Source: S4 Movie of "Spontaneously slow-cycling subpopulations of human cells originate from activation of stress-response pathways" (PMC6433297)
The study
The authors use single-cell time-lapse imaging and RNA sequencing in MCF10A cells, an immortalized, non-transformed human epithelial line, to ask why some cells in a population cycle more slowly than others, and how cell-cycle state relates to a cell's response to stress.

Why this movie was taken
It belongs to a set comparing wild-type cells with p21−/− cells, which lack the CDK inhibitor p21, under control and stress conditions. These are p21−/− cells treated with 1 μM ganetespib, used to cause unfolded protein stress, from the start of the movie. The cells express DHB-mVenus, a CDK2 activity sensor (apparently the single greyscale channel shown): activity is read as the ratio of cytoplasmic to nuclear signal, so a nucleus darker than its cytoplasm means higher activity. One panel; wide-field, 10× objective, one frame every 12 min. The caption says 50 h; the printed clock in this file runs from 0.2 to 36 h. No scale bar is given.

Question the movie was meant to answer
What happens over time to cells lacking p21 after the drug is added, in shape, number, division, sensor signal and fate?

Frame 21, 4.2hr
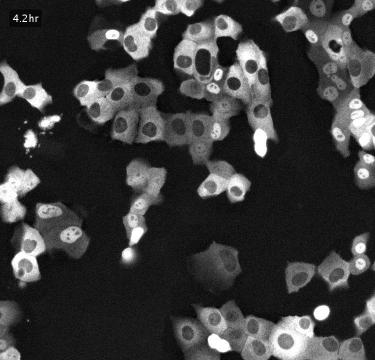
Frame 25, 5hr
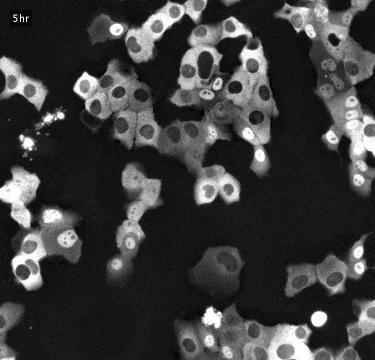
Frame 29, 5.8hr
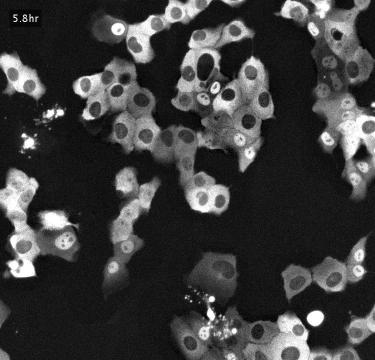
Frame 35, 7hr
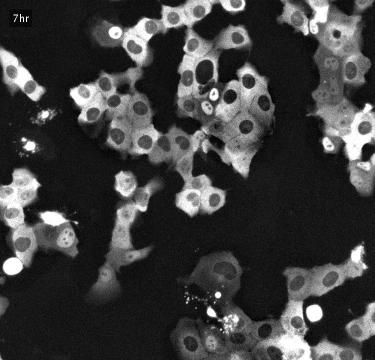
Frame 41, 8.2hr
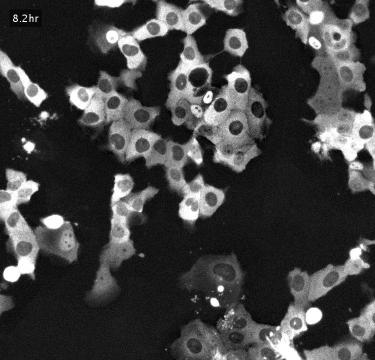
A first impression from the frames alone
The last cell to divide, after a slow mitosis, gives two daughters that both stay CDK2-low for about 20 h without p21. Seen: this cell has a large sensor-free round space and a crescent-shaped nucleus at about 5 h. It then draws in, loses the clear spaces, and stays a smooth ball for about 1.5 h before splitting at 8 h. Earlier mitoses in this field took well under an hour. Both daughters keep intensely sensor-filled nuclei until they die at about 28-29 h, while most earlier-born daughters turned sensor-poor within hours. Established: in other cells, prolonged mitosis can make daughters arrest in the next G1 through a p53-dependent memory, and p21 is the usual effector. Inference: a memory of slow mitosis or maternal stress may hold CDK2 down here through something other than p21, such as p27, p57 or loss of CDK4/6-cyclin D. The matching fate of the sisters points to inheritance from the mother. This is one lineage, and by 8 h the drug alone may have removed CDK4/6.

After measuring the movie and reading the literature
One slow division precedes two stalled nuclei
In one of six timed divisions of human breast cells lacking the brake protein p21 and given an HSP90-blocking drug, cell rounding was slow and both resulting nuclei kept a low cell-cycle kinase signal until death about 20 hours later, but drug exposure was also longest there and a quickly divided cell left one low daughter too, so the cause is untested.

What a p21-lacking cell does after dividing under HSP90 inhibition is the question here. The tests that would link mitotic length to fate were not possible: there is one slow mitosis among six timed, no daughters were tracked without drug, and no CDK4/6 or DNA marker is present.

The lineage itself is real. A lower-left cell forms a large sensor-free space at about 4 h, closes it by about 6 h, loses its visible nucleus, rounds up and splits at frame 40, 8 h. From the last visible nucleus this takes about 1.8 h; five other mitoses took about 36-48 min. If only frames of near-perfect roundness count, it has 4 and four others 0-3, so part of the delay may be slow retraction before nuclear breakdown.

Both resulting nuclei stay sensor-filled until they collapse together at 28-29 h. Nuclear-to-cytoplasmic ratio is about 2.5 at frame 80 and 3.3-4.0 at frame 140, a lower bound because pixels clip. Daughters followed from divisions A to D fell to 1 or below, by about 3 h for B and D and between 4.4 and 6.4 h for C, whose values are not monotonic. These are few, hand-placed points. Division F's daughters were lost too early to score.

One division speaks against mitotic length or birth time as the sole cause. After a 3-frame mitosis, one sister turned sensor-poor within about 5 h and the other stayed sensor-filled for about 7.4 h until it shrank. Other nuclei were low from early frames. In wild-type cells with the same drug, one 3-frame mitosis gave two low daughters to at least frame 100, though there p21 is present. A binucleate cell also remains possible: the nuclei always abut and late on seem to share one cytoplasm, although the neck at frame 40 and unequal cytoplasm at frames 45-66 favour two cells.

My preferred reading, about one half by judgement, is loss of CDK4/6-cyclin D drive by 8 h of drug. A published abstract links ganetespib to lower cyclin D1 and pRb and G0/G1 arrest. The movie tests none of this and its trend with birth time is weak.

The paper says p21 knockout eliminates spontaneous CDK2-low cells, yet Fig 4C keeps a small residue. Its ganetespib panels, in Fig 5 and S7, do not split CDK2 class by p21 genotype. The nearest paper opened, on the MDM2 timer, has a 60-90 min threshold but acts through p53 and p21. What is left is one lineage worth a larger test.

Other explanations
1) Mitotic-duration memory without p21, about 10%. For: about 1.8 h exceeds the 60-90 min threshold reported in RPE1 (PMC11821534); 2 of 2 nuclei stayed low. Against: 1 lineage; drug time confounded; strict spherical time only 4 frames against 0-3; the known pathway needs p53 and acts through p21; one daughter of a 3-frame mitosis also stayed low, its sister did not.
2) Pre-existing or residual p21-independent CDK2-low subset, about 22%. For: Fig 4B-C shows a few percent CDK2-low/emerge in p21-/-; several low nuclei from early frames. Against: two sisters in a rare class is unlikely unless inherited.
3) Failed cytokinesis, one binucleate cell, about 12%. For: nuclei abut throughout, share one apparent dim cytoplasm after about f90 and die together; concordance would be trivial. Against: neck at f40, unequal cytoplasm around the nuclei f45-66. No membrane marker.
4) Condensed, sick or artefactual nuclei, about 6%. For: small, clipped nuclei. Against: nucleolar spots at f90-100, about 20 h of survival before abrupt collapse.

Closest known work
NEAREST OPENED: PMC11821534 (passages read): prolonged mitosis lowers MDM2 and gives p53/p21-dependent G1 arrest, proliferation falling between 60 and 90 min in mitosis. Same: long mitosis, then arrest. Different: RPE1, no HSP90 drug, p21 is the effector. What would be left as new: one p21-null lineage under ganetespib with a slow mitosis and two low nuclei, cause unknown.
PMC6433297 (source, opened): residual CDK2-low p21-/- daughters in Fig 4C, not under this drug.
PMC4946878 (opened by keyword, no match for p21-knockout terms; abstract read): 53BP1-USP28-p53 evoke p21-dependent arrest after prolonged mitosis.
PMC4259452 (abstract only): ganetespib lowers cyclin D1 and pRb, induces p21, G0/G1 arrest in colorectal lines.
PMC2873437 (abstract only): celastrol, G0/G1 arrest in U937.
Four searches returned no p21-null daughters kept CDK2-low after slow mitosis under HSP90 inhibition; that is a limited search.

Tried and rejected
Failed measures, not used as evidence: blob tracking of C's mother drifted to a neighbour; the first nuclear tracker lost the upper-left, right and, for most frames, central nuclei and merged the two late nuclei; the right-hand nucleus was not followed; the bright-nucleus census was contaminated by debris after f105. A round body at lower right (f8-55) re-spread with a sensor-poor nucleus at f56; if it was in mitosis it would speak against rival 1, but this cannot be shown. Exactly repeated frames excluded: smallest frame difference 5.8. Saturation is present and makes N/C a lower bound. Whether the clear space is a vacuole or an engulfed body was not settled.

